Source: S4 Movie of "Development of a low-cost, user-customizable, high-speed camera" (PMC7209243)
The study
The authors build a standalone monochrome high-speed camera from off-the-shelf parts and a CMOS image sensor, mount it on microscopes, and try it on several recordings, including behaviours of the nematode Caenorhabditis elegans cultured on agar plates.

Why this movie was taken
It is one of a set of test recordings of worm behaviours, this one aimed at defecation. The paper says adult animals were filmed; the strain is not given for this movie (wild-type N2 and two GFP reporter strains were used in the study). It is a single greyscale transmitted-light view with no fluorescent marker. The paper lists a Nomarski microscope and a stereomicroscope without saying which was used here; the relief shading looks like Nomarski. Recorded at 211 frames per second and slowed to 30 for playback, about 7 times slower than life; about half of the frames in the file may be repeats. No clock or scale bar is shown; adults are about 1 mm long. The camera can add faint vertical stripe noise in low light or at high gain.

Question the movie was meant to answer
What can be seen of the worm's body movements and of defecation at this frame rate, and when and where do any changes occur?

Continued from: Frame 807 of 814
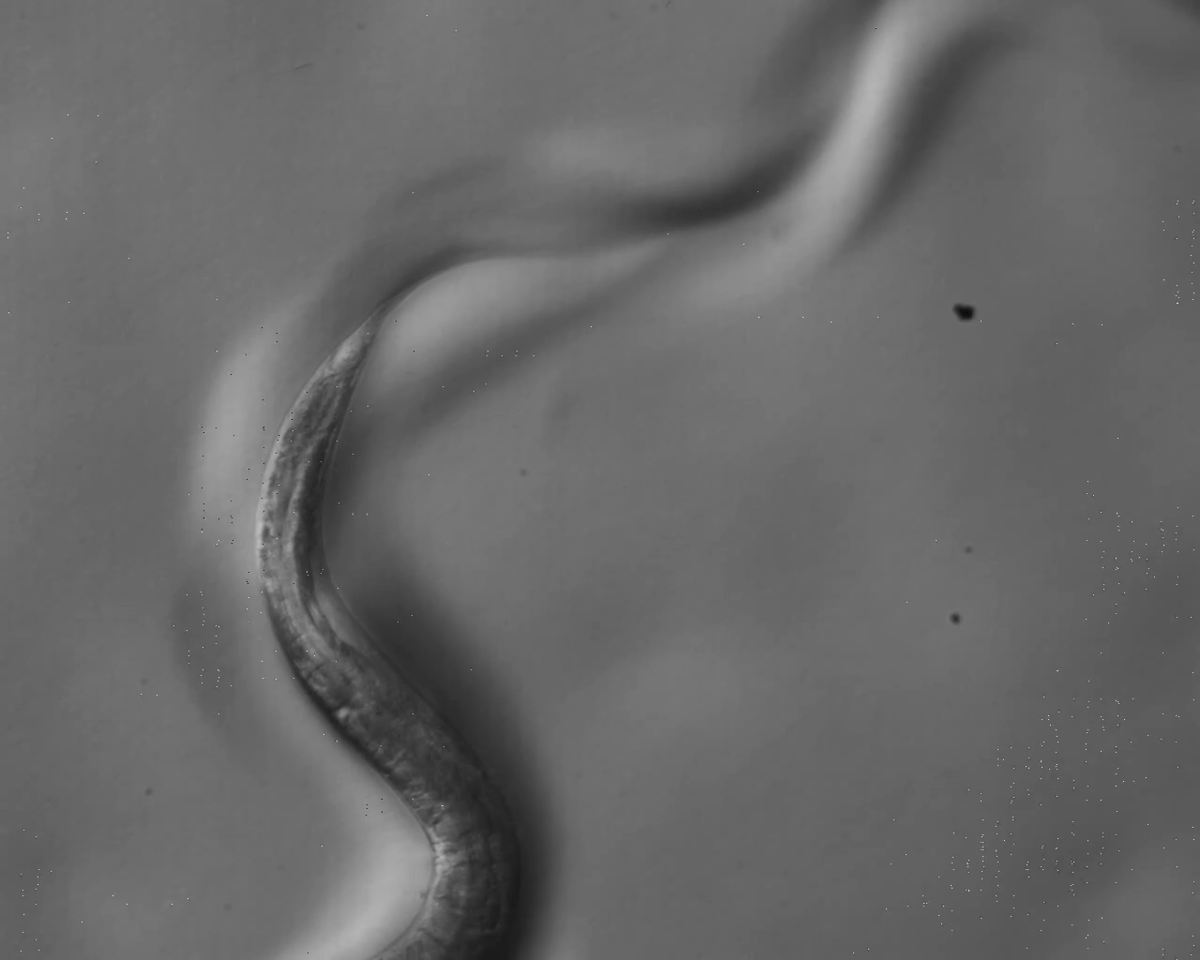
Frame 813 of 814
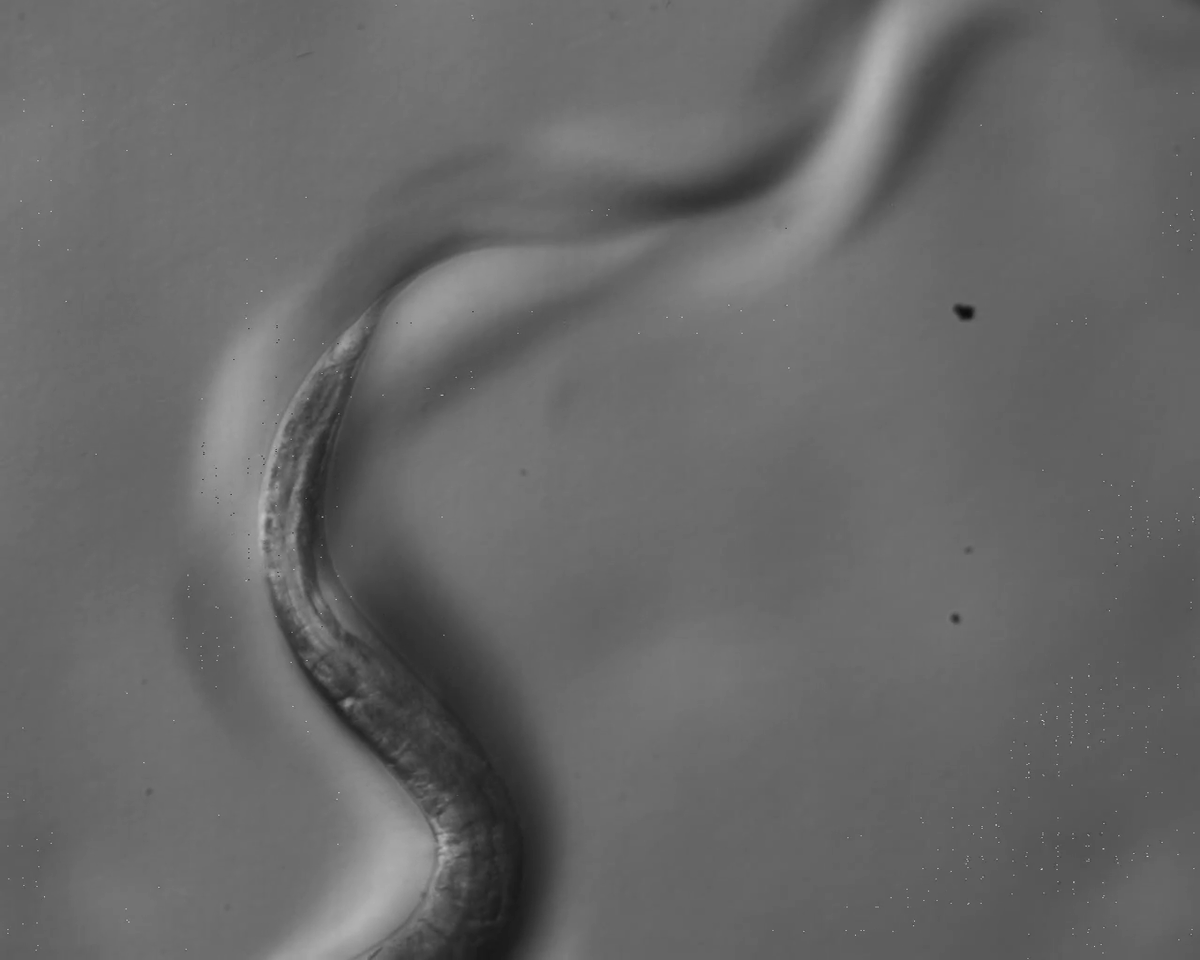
The worm makes no resolvable posture change of its own over these few hundredths of a second of life. It is carried with its agar by what looks like a continuation of the nudge at the end of the last interval. Its tail base, the tissue near the gonad edge and the groove behind all shift the same way by roughly a sixth of a body width. Once the groove's movement is subtracted, a headward advance of about a twentieth of a body width remains, as expected if crawling continues at its recent slow pace.

Both bends keep their curvature, so the body-wall muscles are probably still holding the same dorsal and ventral pattern. The bright band along the concave side of the deep bend persists.

The presumed anus stays flat and the posterior body keeps its spacing, giving no sign of renewed enteric contraction. The recording therefore ends with forward crawling, having shown a relaxing posterior body, one brief posterior squeeze and one opening of the anus, probably with release of gut fluid.

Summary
An adult *C. elegans* crawls using dorsal and ventral body-wall muscles that contract in turn along the body, against a pressurised cavity and elastic cuticle. Agar resists sideways slip, so organs slide headward through bends nearly fixed on the agar and the tail retraces its groove. Real time is probably about 3.9 s: the lamp's regular flicker fits 120 Hz if every file frame is a separate 211-per-second exposure. Times below use that rate.

At frame 1 the worm is almost still and its posterior body is short. From about 0.3 s it slides forward, and the stretch between tail base and gonad edge lengthens by about 20% up to frame 433 (2.05 s), most near the tail. From about frame 441 (2.1 s) this stretch shortens again, by about 7%. The anus opens between 487 and 489 (2.31 s), a hump rises there and the end of the intestine crumples. The hump stays raised for about 0.1 s and has sunk to a streak by 569 (2.7 s), while the posterior body re-extends. Crawling then continues to 813 without another squeeze. Several jumps, including a slow one before frame 163, are plate movements that carry worm and agar together.

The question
The movie answers largely. Crawling is clear: organs slide through stationary bends from about 191 onward while the tail withdraws along its track. Defecation shows best as the posterior squeeze, crumpled gut end and ventral hump at 489–569, just ahead of the tail whip, where the anus should be. The opening takes about a hundredth of a second, and the squeeze starts about 0.2 s earlier. The shortened posterior body at the start, relaxing up to about 2 s, is probably the end of the posterior contraction; its onset was not filmed. The 2.3 s from start to opening fits the roughly 2.5 s reported between the posterior contraction's peak and the anterior contraction that accompanies expulsion (PMC9120479). The head stays out of view, so the anterior contraction cannot be judged. The hump is most likely gut fluid, but everted anal tissue is not excluded, and one event cannot give a cycle period.

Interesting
1. Both shortened states stayed behind the gonad edge: the distance from gonad edge to presumed vulva changed by only 1–3% through relaxation and squeeze. Posterior body-wall and enteric muscles may act without loading the midbody. Moderate confidence. Track strain along labelled body-wall muscles in wild type and in *exp-1* mutants, which lack the excitatory GABA receptor of enteric muscle.

2. The worm crawled forward between the posterior relaxation and expulsion, without backing up. In other work, backing between the body contractions was detected in about half of cycles (PMC4657007), so this cycle would be one of the others. Moderate confidence. Film whole worms over several cycles with true timestamps and a calcium reporter in intestine and AVL/DVB.

3. The hump appeared within about 10 ms but took about 0.3 s to sink and left no solid deposit. Fast ejection of fluid, then drainage, would explain this; everted anal lips are the alternative. Moderate confidence. Feed worms a fluorescent dye and film expulsion at high speed.

4. A bright streak beside the gonad edge at 711 became a longer band by 813 on the concave side of the deep bend. Bending may displace the intestine, although body roll or focus could do this. Low confidence. Take fast focal stacks of worms with labelled intestine, and compare opposite bends.

